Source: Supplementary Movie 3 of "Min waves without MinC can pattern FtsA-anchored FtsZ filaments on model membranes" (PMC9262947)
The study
The authors rebuild parts of the E. coli division machinery outside cells. They make FtsA (which anchors FtsZ to membranes), MinD and MinE from one DNA template in a cell-free expression system (PURE), and test how the Min proteins and FtsA-FtsZ affect each other on flat lipid bilayers and in droplets, with or without MinC, an inhibitor of FtsZ polymerization.

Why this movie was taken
It is the bilayer assay without MinC. FtsA, MinD and MinE were pre-expressed for 3 h at 37 °C, supplemented with ATP, GTP, 3 µM purified FtsZ-A647 and 100 nM purified eGFP-MinD, and placed on a supported bilayer (DOPC/DOPG) in a glass chamber. There are no cells. One confocal field is shown as a two-colour overlay: eGFP-MinD, the reporter of the Min system, in green and FtsZ-A647 in magenta. Imaging was at 37 °C. Scale bar 10 µm. Frame interval and total duration are not given.

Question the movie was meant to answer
When MinD and MinE are present but MinC is not, how are FtsZ and MinD distributed on the membrane over time, and is there any relation between the two signals?

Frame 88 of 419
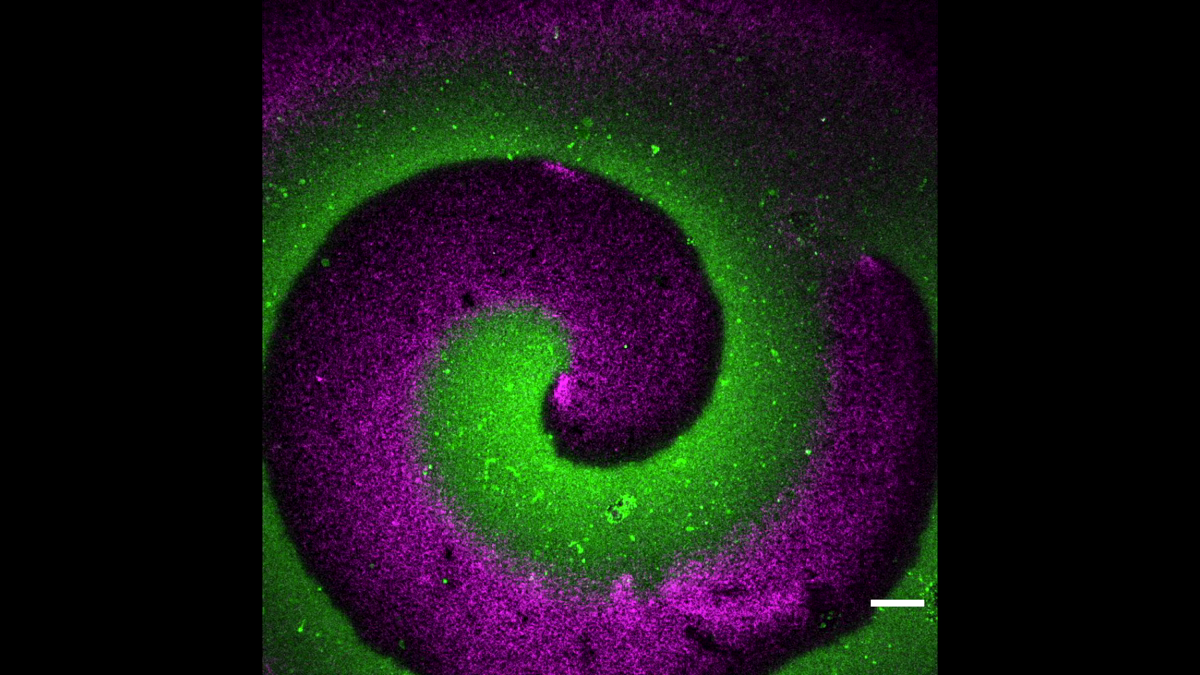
A rotating Min reaction-diffusion wave appears to be organizing the membrane, with FtsZ enriched where MinD is scarce. ATP-bound MinD binds the bilayer cooperatively and recruits MinE, which triggers ATP hydrolysis and releases MinD to recharge in solution. FtsA, unlabelled here, tethers FtsZ, which polymerizes with GTP. In cells, MinC rides on MinD and inhibits FtsZ assembly; with MinC absent, this assay asks whether MinD and MinE alone can position FtsA-FtsZ.

The eGFP-MinD tracer already forms a spiral, its successive trailing edges roughly 40 to 55 µm apart depending on direction, so the expressed MinDE are active. Each MinD band fades gradually on its outer side and ends abruptly on its inner side. In other Min waves, a sharp rear marks the MinE-driven release of MinD, so this spiral is probably travelling outward; one frame cannot prove it.

FtsZ-A647 fills the zones between MinD bands, but unevenly: it is sparse just behind the sharp rear and generally denser toward the next diffuse MinD front. This suggests that FtsZ refills the membrane slowly after MinD leaves and is then displaced again. Since MinC is missing, MinD may compete with FtsA for membrane, or its flux may push FtsA-FtsZ aside; this frame cannot distinguish them.

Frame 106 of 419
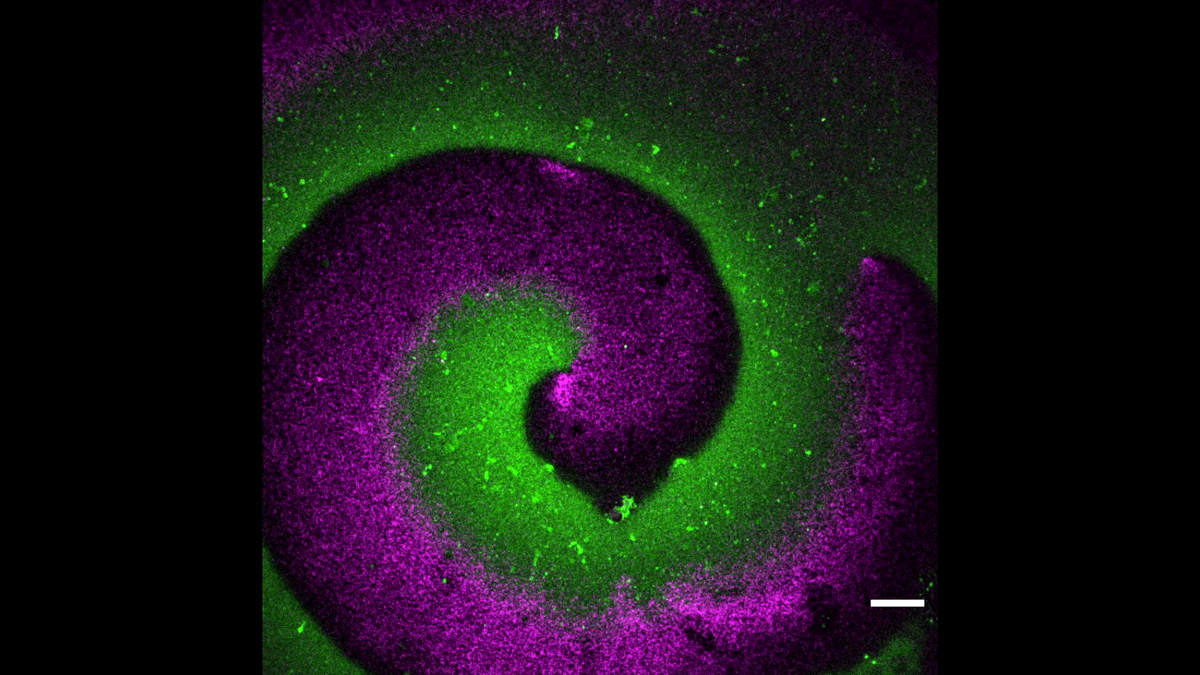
The MinDE spiral does travel outward, as its sharp rear suggested. Beside the core, MinD's diffuse front and sharp rear have each moved outward by roughly 3 to 6 µm while the tip stays nearly in place, so the arm pivots clockwise. At the front MinD is binding new membrane; at the rear, MinE probably strips it off.

FtsZ follows this cycle. It thins where the front arrives, and it has thickened on membrane that was nearly bare behind the rear earlier, whereas newly vacated strips are still dark. This supports slow FtsZ return and repeated displacement without MinC. Competition and MinD-driven transport both remain possible.

A few dense FtsZ patches, including one at the core, stay put as the rear moves away, so that FtsZ is probably held in bundles or at membrane defects. Below the core, the rear has jumped ahead to a MinD-rich aggregate, forming a cusp; a local defect may hasten MinD release there.

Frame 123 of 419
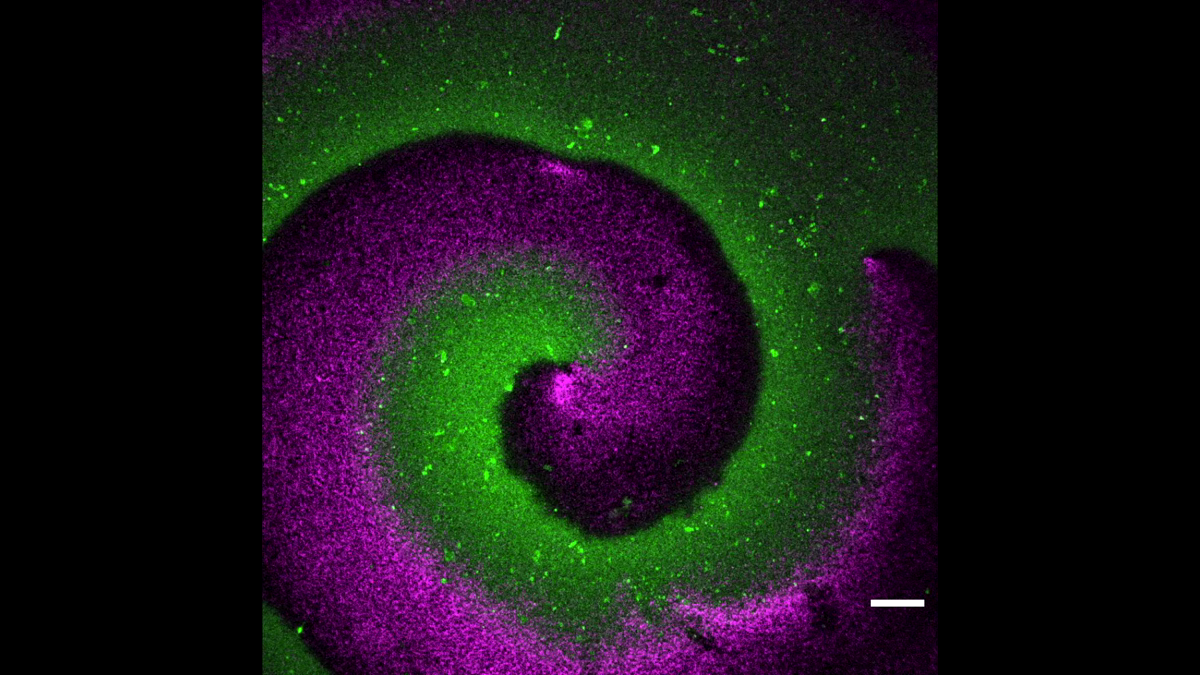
The MinDE spiral keeps turning outward from a nearly fixed tip, and FtsZ keeps retreating ahead of it. Around the core, MinD's front and rear have each advanced about 3 to 5 µm. At the front the two signals overlap as MinD rises and FtsZ thins, so FtsZ probably leaves progressively rather than at a sharp boundary. Behind the rear, a depleted strip persists, with FtsZ denser farther back, again fitting slow reassembly.

The cusp below the core has rounded out as MinD left on either side. Its aggregate lost most of its eGFP-MinD once the rear passed, so much of that MinD was exchangeable, perhaps bound to extra membrane, rather than an inert clump.

FtsZ's dense patches still have not moved. At the one on the outer arm, the rear lags and is now notched, so that spot locally slows MinD release. A membrane defect or the FtsZ bundle itself could do this; the correlation cannot say which.

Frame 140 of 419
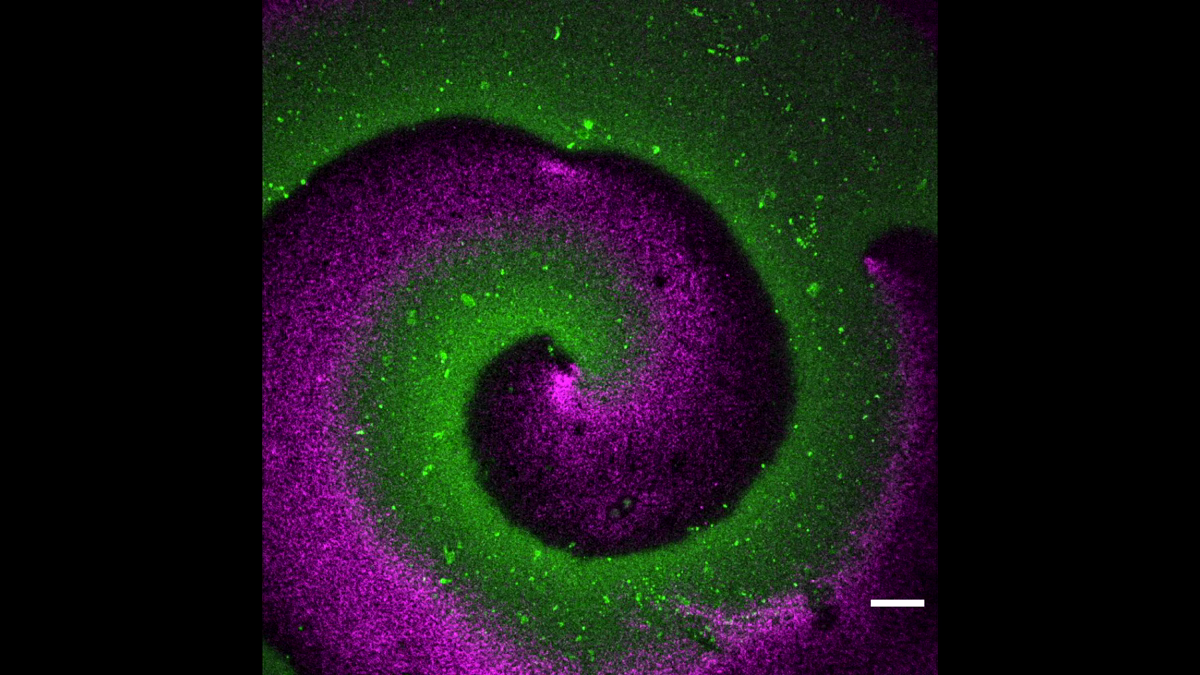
The MinDE spiral continues its clockwise turn, and MinD now binds around the core's FtsZ patch from the far side without displacing it. Beside the core the rear has moved out about 6 µm, and on membrane bared earlier FtsZ has visibly filled in. Small spots within that membrane stay poor in FtsZ. The largest is the emptied aggregate below the core, which held abundant MinD only recently and still keeps a trace, so it is membrane that binds MinD but excludes FtsZ rather than a simple bilayer gap.

Below the spiral, the advancing MinD front has reduced a broad FtsZ zone to a thin, streaky remnant. Displacement is therefore gradual, and some FtsZ, perhaps bundled, resists it longer.

The FtsZ patch near the field's edge also sits where a MinD front meets a rear. The front moves in below it while the rear retreats above, so it probably marks a second, counter-rotating spiral core. This adds an explanation to my earlier one: MinD may remain low at pivots, letting FtsZ accumulate there. The patch at the outer-arm notch is not at a pivot, so defects or bundling remain possible there.

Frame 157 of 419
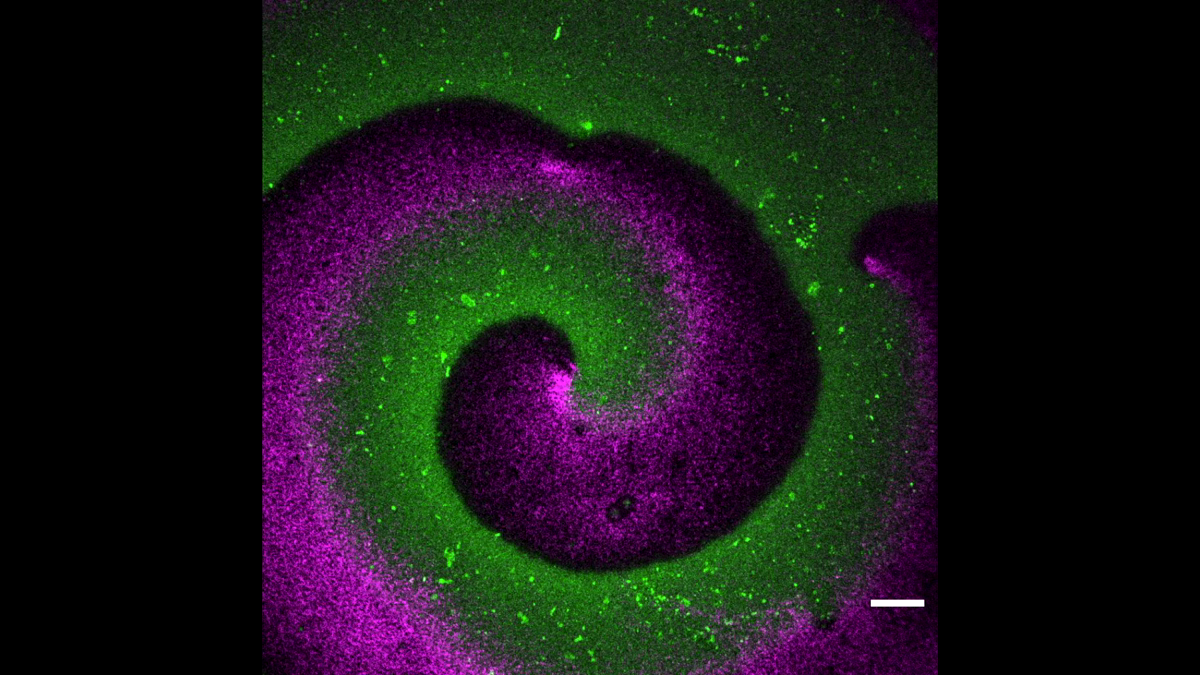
The MinDE spiral turns further around its fixed core, and the release edge now wraps over the top of the core's FtsZ patch. The rear has moved out about 5 to 6 µm on its receding side, while fresh MinD fills in beside the patch on the opposite flank. FtsZ directly below the patch and on the membrane the rear has vacated is still rebuilding, so the patch is now the junction between a MinD front and a MinD rear.

The second patch, near the field's edge, behaves as a core too: its MinD-free zone has grown and curled around the far side of the patch, in the opposite sense, which strengthens the case for a counter-rotating partner.

Below the spiral, the streaky FtsZ remnant has mostly faded under MinD, so that material resisted displacement but was not permanently anchored. Beside the core, FtsZ now forms a narrower, denser crest just ahead of the MinD front, with a broad sparse zone outside it. MinD-driven pushing could sharpen such a crest, but so could longer refilling time plus removal at the front.

At the outer-arm notch, the rear has moved beyond the FtsZ patch yet still lags beside a MinD aggregate. That aggregate, or membrane beneath it, may be slowing release rather than the FtsZ bundle.

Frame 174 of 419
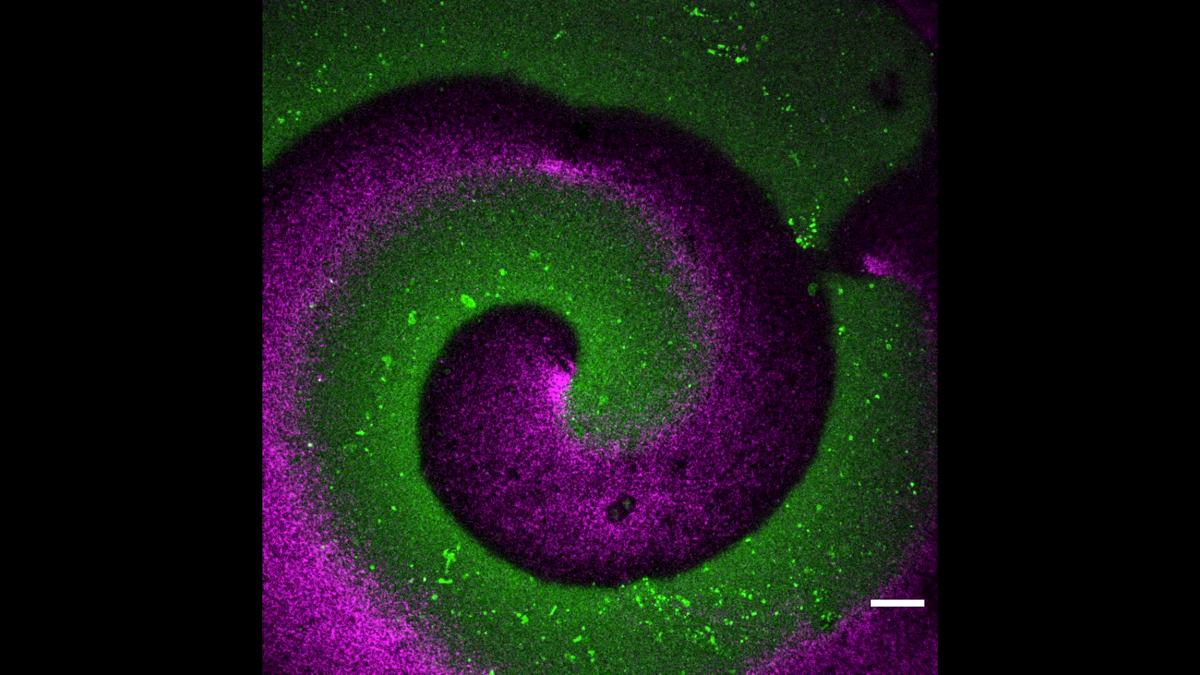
The two MinD release edges have met: the main spiral's rear joins the MinD-free zone of the second core, cutting the band between them in two. The inner piece now ends beside the second FtsZ patch, while the outer piece continues away. A counter-rotating spiral pair would share and then sever an arm in this way.

Release sped up here. The main rear moved only about 3 to 4 µm elsewhere, yet the last MinD bridge vanished late in the interval, as the second core's rear surged outward and a separate MinD-poor hole opened ahead of it. MinE probably strips MinD faster where the band is old and thin or attacked from both sides; a membrane defect could also explain the hole.

The joined corridor is still poor in FtsZ, supporting slow refilling. At the outer-arm notch, the aggregate has lost its eGFP-MinD and the rear has smoothed, while the FtsZ patch persists just ahead of the next MinD front.

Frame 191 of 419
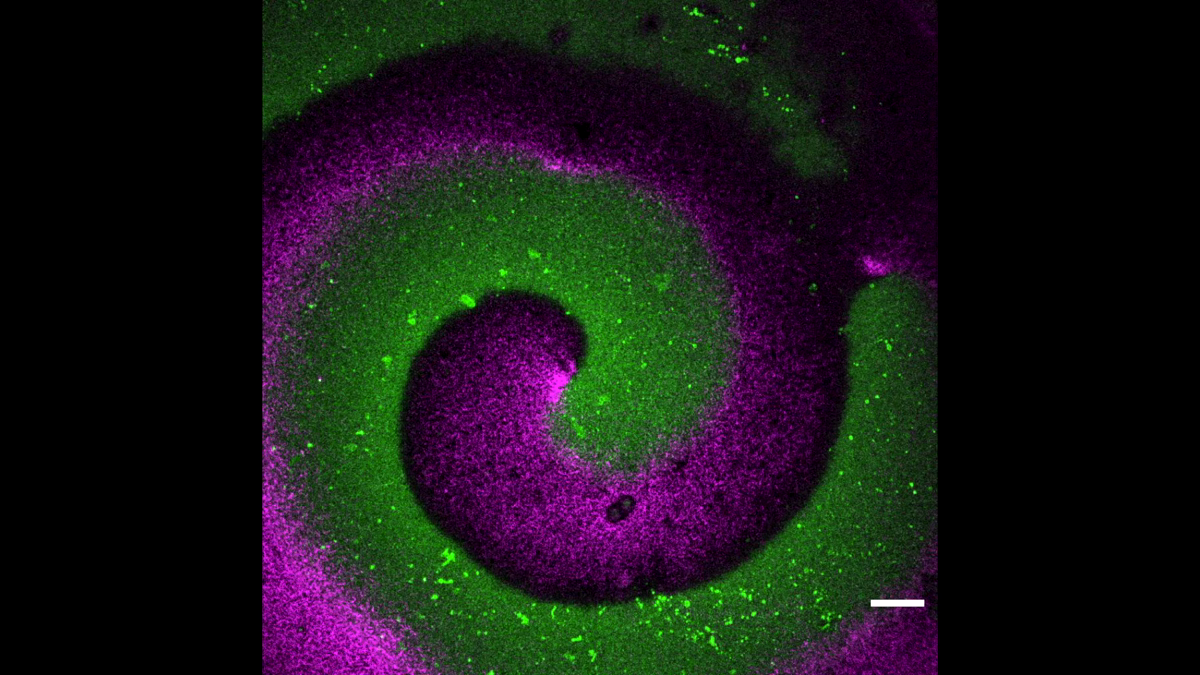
MinD is now being released almost all at once from the severed outer band, rather than only from its moving edge. Late in the interval, roughly 20 µm of that band beyond the second core emptied, leaving faint islands of MinD, while the main rear moved only 3 to 4 µm over the whole interval. This old band was broad, fairly uniform and already dim, so neighbouring areas probably reached the MinE-driven release point nearly together; such a fast "front" needs no fast transport.

The earlier hole merged with the cleared zone, and new holes opened ahead of the rear, which favours a band primed for release over one unusual defect, although defects may still seed the holes. The inner band's cut end has rounded off beside the second FtsZ patch, as expected of a spiral tip.

FtsZ is still sparse on the newly emptied membrane, so losing MinD does not immediately restore it. The outer-arm patch has shrunk as the MinD front reached it, so part of that FtsZ is displaceable too.

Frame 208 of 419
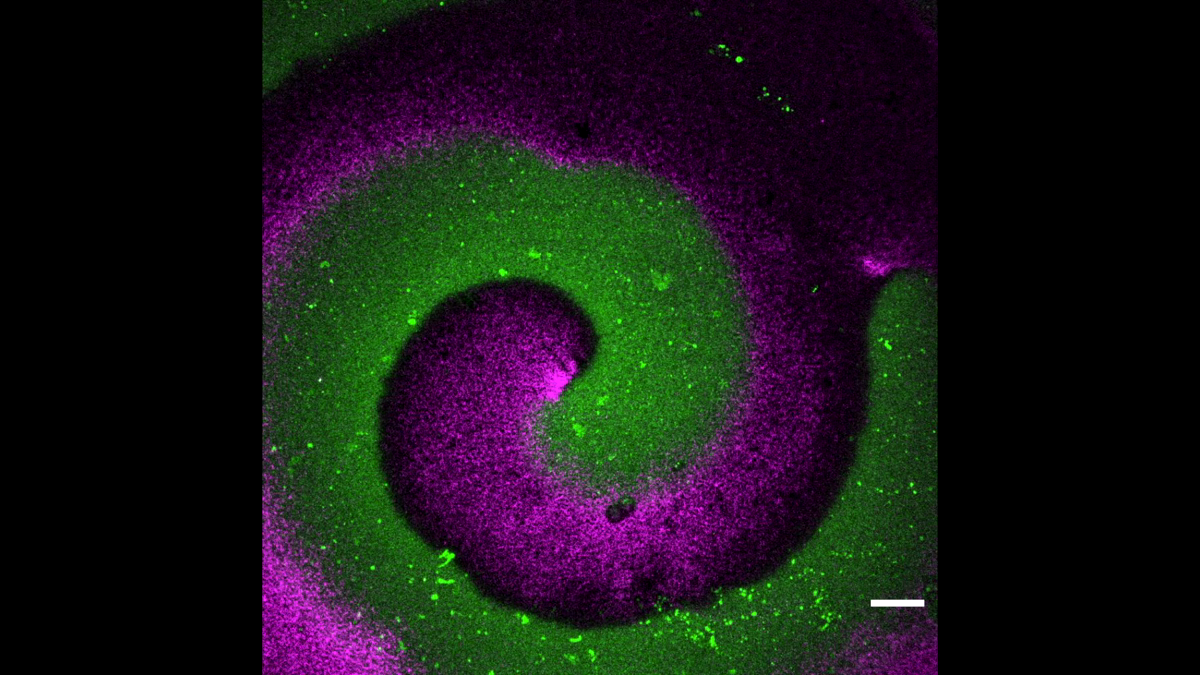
MinD has finished leaving the severed outer band beyond the second core. The faint islands shrank to a short strip around bright aggregates, then only the aggregates kept MinD, so they hold it longest. The main rear advanced only about 2 to 5 µm, so this remains bulk release from a dim band.

Aggregates also snag the main rear: a notch beside one above the core smoothed out as its MinD left, and another is now forming below the core. Neither has a visible FtsZ patch, which favours aggregates or altered membrane slowing release over FtsZ bundles.

At the outer-arm FtsZ patch, MinD's front has advanced on one side but stays indented at the fading patch. Residual FtsZ may resist MinD binding, fitting mutual competition, though a membrane defect could also do this. The emptied outer membrane is still FtsZ-poor, while FtsZ persists at both pivots.

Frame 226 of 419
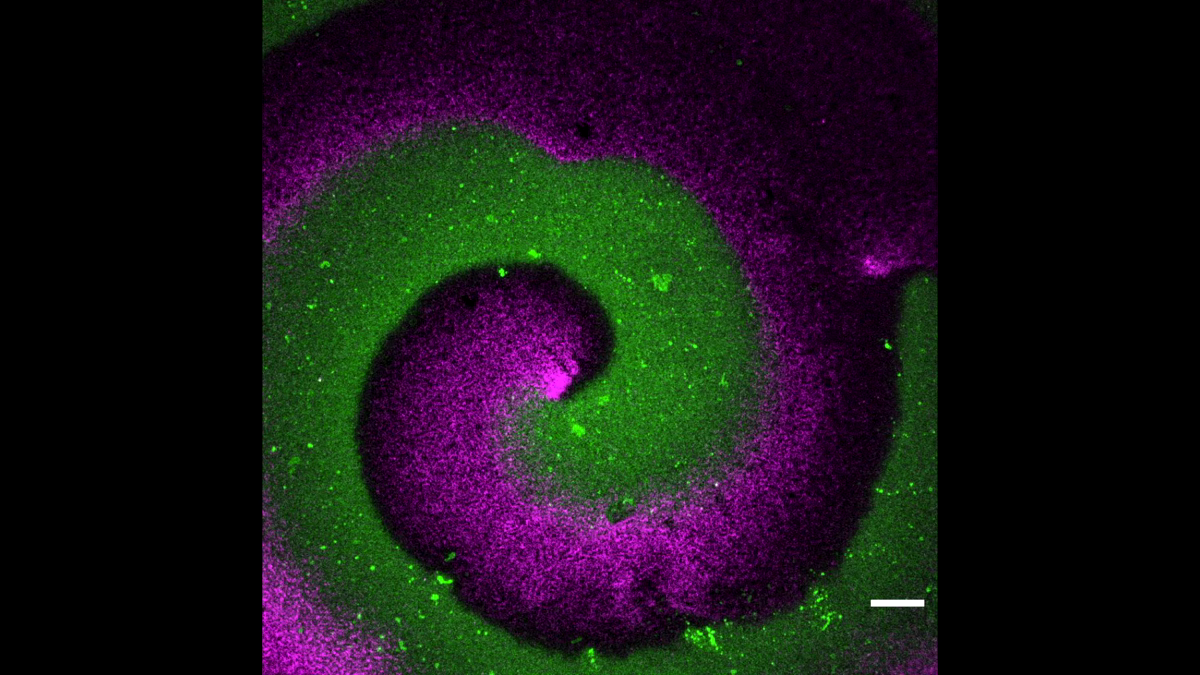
MinD and MinE keep cycling, so the spiral turns outward while FtsZ slowly rebuilds behind it. The main rear has advanced about 3 to 6 µm and moved fastest toward the second core, narrowing the inner MinD band there. Below the main core, FtsZ has thickened on membrane that MinD left earlier, while the fresh strip at the rear stays dark. The emptied outer membrane shows only a faint FtsZ gain, so recovery there is just beginning.

MinD in the outer band's aggregates has now almost completely gone, so it was delayed in leaving rather than permanently trapped. Below the core, the rear has passed on both sides of the aggregate it snagged on, which still holds a notch, again pointing to locally slowed release.

MinD has covered the original outer-arm FtsZ patch, yet its front is slowing along that arc: it gained only about 2 to 3 µm there, against about 5 µm elsewhere. FtsZ just outside the indentation has meanwhile grown denser. FtsZ may be resisting MinD, or may simply keep building where MinD arrives late; a membrane defect at the notch remains possible. The emptied aggregate below the core has regained some MinD but no FtsZ, as expected of altered membrane that favours MinD.

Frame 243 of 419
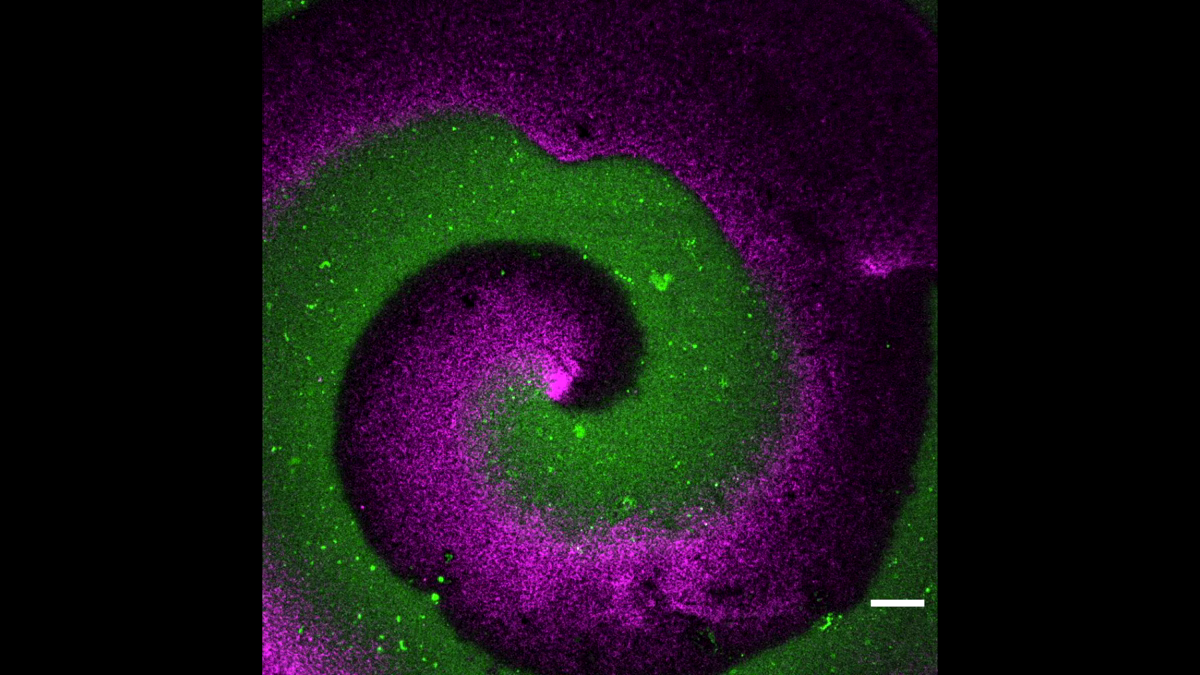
MinD release is pivoting under the core's FtsZ patch, so the spiral has begun another turn around a nearly fixed point. The rear curls below the patch as a rounded MinD-free lobe and has advanced about 4 to 6 µm around the core. MinD binding keeps pace on the opposite side, thinning FtsZ beside the patch while FtsZ farther out, below the core, stays dense.

The inner MinD band beside the second core has almost left the field as the main rear moved outward about 6 µm. FtsZ remains sparse on that fresh membrane and thicker nearer the core, again consistent with delayed refilling.

MinD's front has nearly stopped along roughly 40 µm of the outer arm, including the notch: it gained only about 2 to 3 µm, against about 5 µm elsewhere, and its diffuse edge has sharpened. FtsZ lining it has thickened a little. So long a stretch is more than one point defect, so FtsZ may be resisting MinD binding, or old MinD there may be shifting from net binding to release.

MinD has now filled much of the dark spot below the core, so its membrane can bind MinD. Lower down, aggregates that lost MinD leave patches poor in both proteins, perhaps altered membrane where FtsZ rebinds poorly.

